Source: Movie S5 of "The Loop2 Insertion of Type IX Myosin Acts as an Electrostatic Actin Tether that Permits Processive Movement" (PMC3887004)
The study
The authors purify the single-headed motor region of myosin IX from the worm Caenorhabditis elegans, whole or lacking one of two class-specific parts (an N-terminal extension or a long insertion in loop2), and compare the versions in motility assays with purified proteins. There are no cells in the frames.

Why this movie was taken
It is the example filament assay for the construct without the loop2 insertion (headΔins, replaced by three glycines). The motor, applied at 200 nM, is fixed to the coverslip through biotin and streptavidin and is not itself visible. Rabbit muscle actin filaments labelled with TRITC-phalloidin (white on grey) are bound without ATP, then 2 mM ATP with methylcellulose is added. Single panel, TIRF-objective fluorescence microscope. The printed clock runs from 0 to about 10 min; the methods give 20 s between images for this construct, but the exact interval in this file is not confirmed. Scale bar 10 µm.

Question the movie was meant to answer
What do actin filaments do over time on a surface coated with this construct after ATP is added?

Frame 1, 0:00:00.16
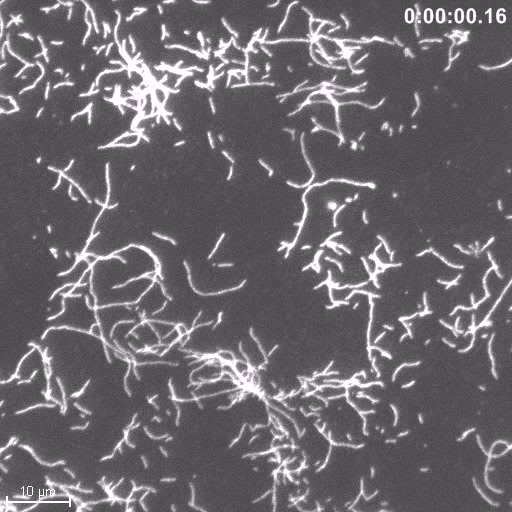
The assay has reduced actin-based transport to two proteins: myosin IX heads fixed to glass and actin filaments lying on top. Each head presumably binds actin, swings its lever as it releases phosphate and ADP, then lets go or loosens its grip when ATP binds; mammalian class IX heads hold actin unusually tightly through much of this cycle [PMC9775386]. Anchored heads should therefore push a filament along its axis, with its pointed end leading, because worm myosin IX is reported to move toward plus ends [PMC9775386]. A single head has no partner to hold the track while it is detached, and the long, positively charged loop2 insertion of class IX myosins has been proposed to act as a tether to actin. With that insertion replaced by three glycines, the experiment asks whether filaments still glide and stay attached in ATP.

At the start, the filaments lie close to the surface, in sharp focus, from about a micrometre to well over ten micrometres long. Many cross or run together in brighter bundles, so the apparent branches are probably overlaps; some of the clustering may predate ATP or come from methylcellulose, which can bundle actin at higher concentrations [PMC2443286]. Rigor heads probably captured them before ATP, but one frame cannot separate rigor binding from active cycling. Because phalloidin blocks depolymerisation, later shortening would more likely mean breakage than subunit loss.

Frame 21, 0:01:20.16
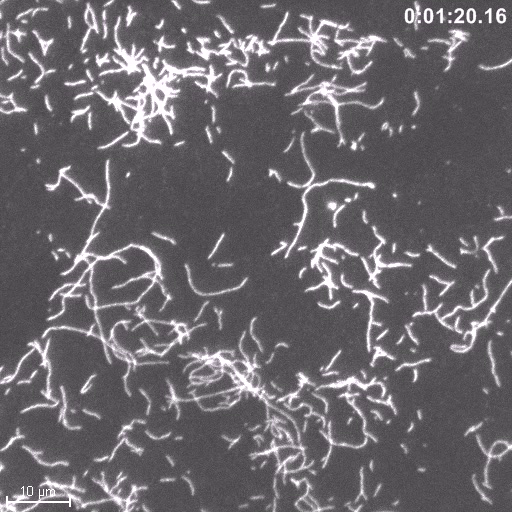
The loop2-deleted heads are moving actin, so this construct still turns ATP into filament transport. A free, bent filament just right of the lower bundle moves both of its ends the same way, the front by about 1.8 µm and the rear by about 1.5 µm in 80 s (roughly 20 nm/s), too directional for simple jiggling. Another filament pulls free of the top of the bundle at a similar pace, and its front bends round as it goes, as expected when heads push the front along a new path and the rest follows.

Transport is uneven. The long, lone curved filament above the bundle slides only about 0.5 µm (6-7 nm/s), and the T-shaped assembly and several isolated rods barely move. Inactive or rigor-like heads probably slow or pin these, or crossing filaments pull against one another.

The parallel lower bundle has loosened into shorter, wavier pieces. Above its right part, a long upright filament draws its lower end up by about 1.6 µm in even increments, so gliding explains its earlier end better than severing does.

There is no mass loss of actin, so the insertion is not needed for retention here, although methylcellulose slows the escape of detached filaments.

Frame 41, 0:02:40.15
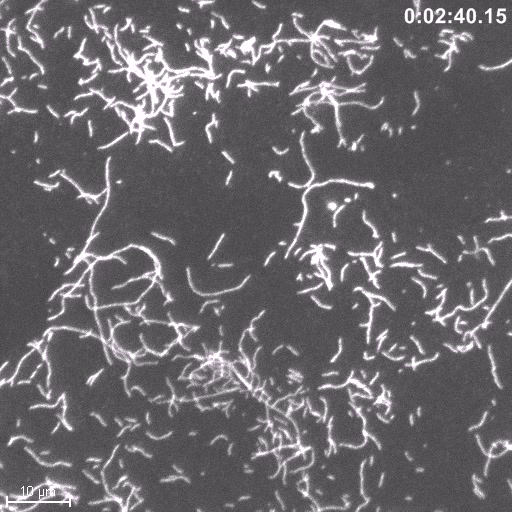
The loop2-deleted heads keep transporting actin, and that same force now seems to break filaments. The hooked end of a long filament at the right edge was continuous before and is now a cluster of short pieces beside a straight remnant. The lower network also opens into gaps and crumpled stacks of fragments, as expected if motors push the rear of a filament whose front is pinned. Breakage at tight bends fits muscle myosin assays, where filaments usually snap at sharp turns [PMC7948409], though overlapping filaments sliding apart probably contribute. Photodamage is less likely to be the main cause, because the large, nearly motionless crossed assembly stays whole under the same light.

Beside the right-hand network, a straight filament glides out lengthwise by about 2 µm, roughly 25 nm/s. The lone curved filament creeps only about 0.5 µm, and nearby rods stay put, so active and pinning heads probably coexist. Most actin remains bound.

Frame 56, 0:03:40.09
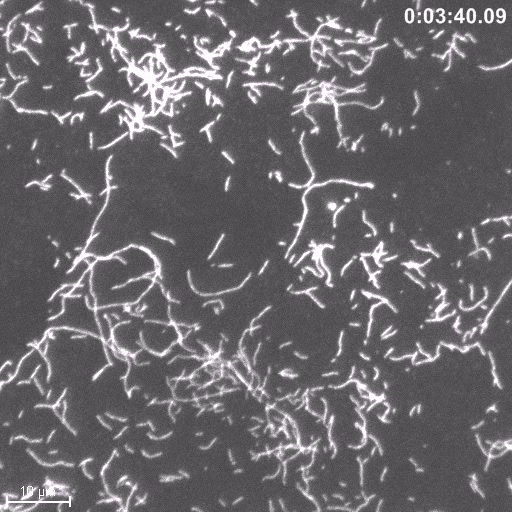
The loop2-deleted heads are still sliding actin, and they now rearrange the network as well as breaking it. Beside the lower right tangle, an L-shaped filament loses about half of its short arm while its upright part remains. The arm shortens evenly by about 1.5 µm in 60 s, so its rear end is being drawn round the bend at roughly 25 nm/s; a break at the corner would have removed it at once. At the right-hand network, fragments meet end to end in a zigzag chain. Gliding and overlap probably explain this; no actin monomer was added for growth, but annealing cannot be excluded.

Breakage or separation continues just above the zigzag chain: a long wavy filament that was continuous opens at its sharpest bend, and the two parts move apart. Snapping at the bend under motor force is likely, although two overlapping filaments would part in a similar way.

The filament that had glided out beside the right-hand network keeps going: its rear follows by another 2 µm, about 30 nm/s, while its front turns to one side, perhaps steered by the filament it meets. The large crossed assembly and isolated rods remain pinned, and actin is still retained.

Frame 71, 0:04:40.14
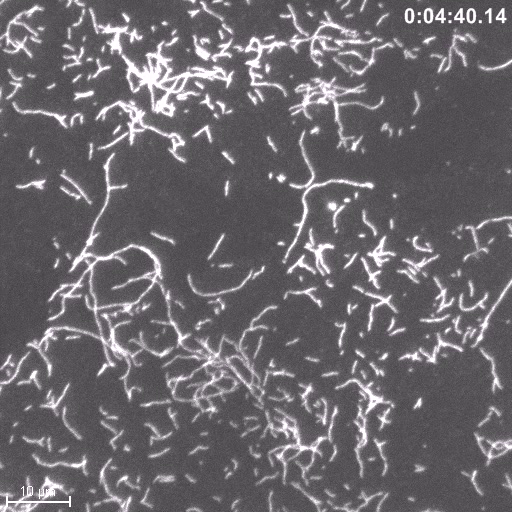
The loop2-deleted heads keep moving actin past stalled actin, so pinning is a local condition, not a general loss of activity. A short filament crossing the long upright filament at left slides through the crossing by about 1.3 µm in 60 s, roughly 20 nm/s, while the long one creeps along its own axis by only about 0.4-0.5 µm (7 nm/s), away from the ring-shaped network. Just to its left, a short piece slides about 1.5-2 µm back along a stationary rod. Each filament's own polarity presumably sets its direction, as randomly oriented heads can only push along it; how many working and stalled heads it meets may set its speed.

Beneath the upper left network, a long filament still rooted in the network slides its front out by about 2 µm, at the fast end for this field, until it reaches a neighbouring cluster. Gliding therefore also builds contacts.

The zigzag chain at right has separated into pieces, so its junctions were probably temporary contacts; this weakens the annealing alternative. The large crossed assembly remains immobile, and there is no obvious loss of bound actin.

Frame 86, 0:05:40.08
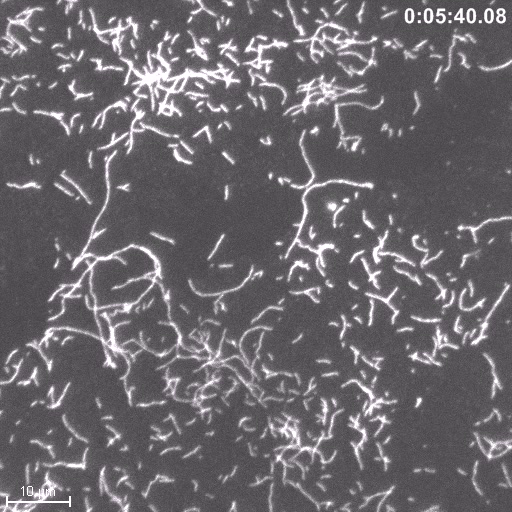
The loop2-deleted heads are still moving actin at about the same pace, so ATP is evidently not yet limiting, and one short filament now shows how motor force can cause damage. After crossing the slowly creeping upright filament at left, its rear advances about 1.4 µm and clears the crossing, while its front gains only about 0.5 µm or less. The front bends, then forks. Probably a pinned front was pushed from behind until the filament folded or snapped. An arriving second filament is less likely, since none lay beside it in this open area.

Nearby, the short piece keeps sliding the same way along its rod, another 1-1.5 µm, suggesting a fixed polarity. Below the upper left network, the junction formed a minute ago comes apart: the section beyond the bend moves on and leaves a gap of about 1 µm. Either the filament snapped at the bend or two filaments that had only touched have parted. At the far left, a bright overlap between two aligned filaments shrinks until a similar gap opens, which is sliding apart. Pulling alone is a weak explanation, because actin resists breakage by stretching far better than by bending [PMC7948409].

The dense networks keep loosening into fragments, yet the large crossed assembly stays pinned and most actin remains bound.

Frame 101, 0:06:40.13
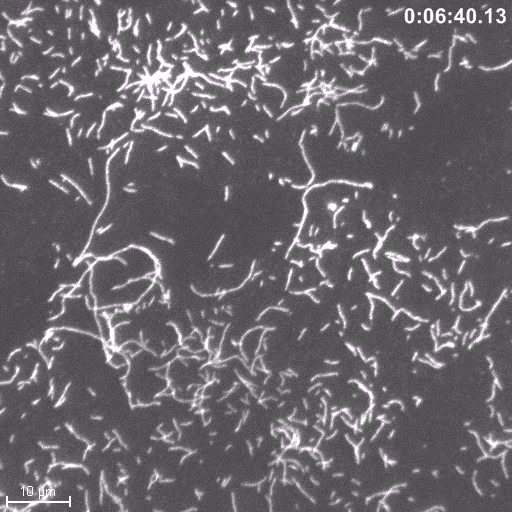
The loop2-deleted heads continue to slide actin at roughly 10-35 nm/s, and filaments separate while others keep running. The lone curved filament shows gliding most cleanly: its two ends advance together by about 1 µm along its own arc, with its length of about 13 µm unchanged, as expected when heads push the whole filament. Its pace has risen to about 16 nm/s from 7 nm/s at the start, so its drag or its share of working heads has probably changed. At the far left, another filament travels about 2 µm, its front bending as it leaves the field.

The forked short filament moves about 1 µm farther from the upright filament it crossed, and its prongs now lie nearly parallel. Its front was therefore held only briefly, probably by slow-releasing heads; two side-by-side fragments now seem likelier than a lasting fold.

The long arc in the lower left network has lost continuity below its outer bend, leaving a gap of about 2 µm. The upper section's free end draws back evenly, at about 30 nm/s, into a brightening knot at the bend, while the lower filament slides the other way. Two overlapping filaments gliding apart fit this better than a single filament torn by tension. The large crossed assembly and several rods still do not move, and most actin stays bound.

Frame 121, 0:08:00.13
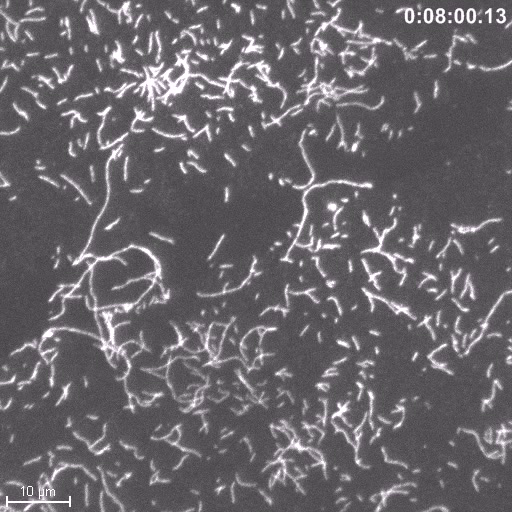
The loop2-deleted heads still drive gliding at roughly 10-30 nm/s after eight minutes, with no sign of ATP running out. The short piece beside the stationary rod slides about 2 µm farther the same way and clears the rod while the rod stays put, so heads on the glass, not contact with the rod, must be pushing it. The lone curved filament draws in its rear by about 1.6 µm (20 nm/s), but its front gains only about 0.5 µm and its visible length falls by about 1 µm. Its front has probably met resistance, so the rear is being pushed into a crumpled or overlapping tip. The former forked filament now appears as two pieces, one left behind and one shifted sideways, which favours breakage over a lasting fold.

Below the upper left network, a filament glides 1.5-2 µm lengthwise until its front meets the neighbouring cluster, forming a U by contact, not growth. The network's compact core meanwhile opens into spokes and a loop, probably because its filaments point in different directions and heads push them apart. The large crossed assembly remains pinned, and most actin is still bound.

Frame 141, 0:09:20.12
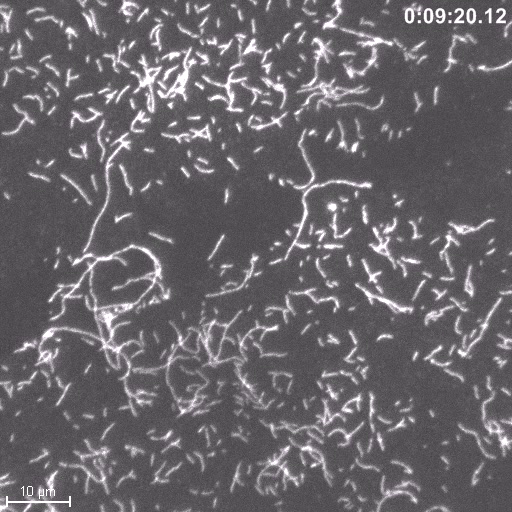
The loop2-deleted heads still drive gliding after nine minutes, and slow filaments can speed up. The long upright filament at left, which crept at about 7 nm/s in the first minutes, now draws its lower end about 1.3 µm clear of the ring-shaped network, roughly 17 nm/s. Its two ends had advanced together by about 2 µm by 5:40, so the whole filament is gliding; probably fewer slow-releasing heads or crossing contacts now hold it back.

The short piece that cleared the stationary rod moves another 1.7 µm, roughly 20 nm/s, in the same direction and without obvious shortening. The lone curved filament's rear keeps pace at nearly 20 nm/s, but its front stays at a bright knot and a kink forms behind it, so the filament is being compressed against something that holds its tip. At lower right, a bright bundle shifts about 1 µm along its axis, so heads can carry grouped filaments too.

The spoked core of the upper left network spreads into loose rods, and the bent filament at the right edge loses its upper arm, probably by breakage at the bend, though sliding apart is possible. The large crossed assembly remains pinned. Most actin stays bound, with methylcellulose still helping retention.

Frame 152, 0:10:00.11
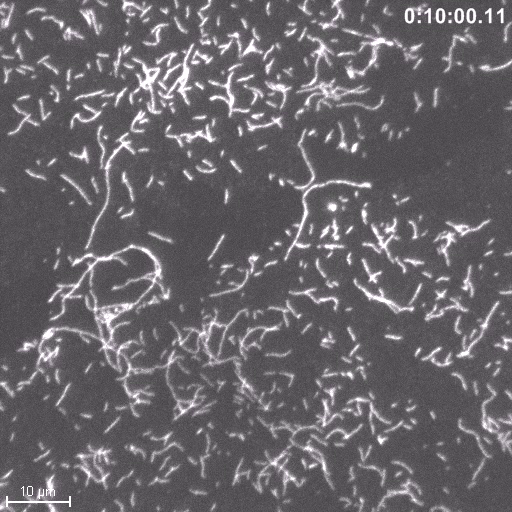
The loop2-deleted heads are still gliding actin at ten minutes, so ATP supports transport throughout the recording, and the lone curved filament now breaks. Its rear has kept moving at nearly 20 nm/s into a front held at a bright knot; the kink behind the knot opens, leaving a stub of about 3 µm while the remaining 7-8 µm lies separate. This is the expected result of buckling a pushed filament against a fixed tip, and muscle myosin assays show the same weakness of actin at sharp bends [PMC7948409].

The long upright filament keeps drawing its lower end away from the ring-shaped network, another 0.6 µm or so (about 15 nm/s), although other actin now crowds its upper end. Just to its left, both ends of a wavy filament shift the same way by about 1.2 µm, roughly 30 nm/s, until its front meets the upright one. The short piece beyond the stationary rod also continues in its old direction. To the right of the upright filament, a small V-shaped piece separates at its corner into two fragments. It probably snapped at the bend under motor force, but overlapping pieces sliding apart would look similar.

The large crossed assembly remains pinned, and most actin is still bound. The insertion is therefore not essential for gliding under these methylcellulose conditions; its effect on speed or attachment needs comparison with the intact head.

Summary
Surface-bound, loop2-deleted myosin IX heads turned ATP into actin sliding throughout the recording. Each head presumably binds, strokes and releases, so several together push a filament along its axis. At 0:00 the actin consisted of long filaments and bundles. By 1:20 some were gliding, and running filaments mostly kept to about 10-25 nm/s until 10:00; among short, trackable pieces the median was about 14 nm/s, with roughly a fifth nearly still. Motion was uneven: the large crossed assembly and some isolated rods stayed almost pinned while neighbours moved, although one filament of the crossed assembly crept about 1 µm in ten minutes. The long upright filament and the lone curved filament started at about 7 nm/s and later ran at 15-20 nm/s. From the first minutes onward, the networks broke up or loosened: the number of separately visible pieces rose from about 110 to 260. Some filaments probably buckled and snapped at bends, while other gaps opened because overlapping filaments slid apart. The total visible filament length did not fall, so most actin remained near the glass.

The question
After ATP, filaments glide slowly along their length on this construct, many break or slide apart, some remain stalled, and most stay bound. The movie answers this clearly at the qualitative level. Gliding is shown best by the lone curved filament (0:00, 2:40, 5:40, 6:40), whose 13 µm length stays constant while both ends advance, and by the short piece leaving the stationary rod (5:40, 8:00, 10:00). Comparing 0:00 with 10:00 shows fragmentation; the crossed assembly shows pinning.

It answers only partly why. The insertion is not essential for gliding or retention here, but methylcellulose aids retention and there is no run without ATP. The paper's example movie of the intact head (Movie S3) also shows gliding, loosening and short fragments, with short pieces moving at a median of about 27 nm/s. Loss of the insertion may therefore slow gliding by about half, but one movie of each cannot establish it. Motor direction cannot be read from unmarked filaments.

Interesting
1. The lone curved filament keeps its length to 6:40, then shortens from about 13 to 10.5 µm by 9:20 as its rear runs on while its front stalls at a bright knot. By 10:00 it has parted at a kink, leaving a stub of about 3 µm. A fixed tip probably makes motors crumple and then snap the front. Fairly sure; faster imaging with sparse two-colour marks on the actin would separate folding, breakage and overlap.

2. Stalled and gliding actin coexist within micrometres for ten minutes, and some slow filaments speed up. Inactive heads, uneven motor density or nonspecific sticking could hold filaments back; in muscle myosin assays, dead heads obstruct sliding and blocking them raises the fraction of moving filaments [PMC6494787]. The coexistence is certain, the cause is not; label the heads, remove or block dead heads, and vary motor density.

3. The compact core of the upper left network becomes star-like at 8:00, then spreads by 10:00. Heads may push filaments outward from a tangle according to polarity. Low confidence, since chance orientation could look similar; polarity-marked filaments would test it.

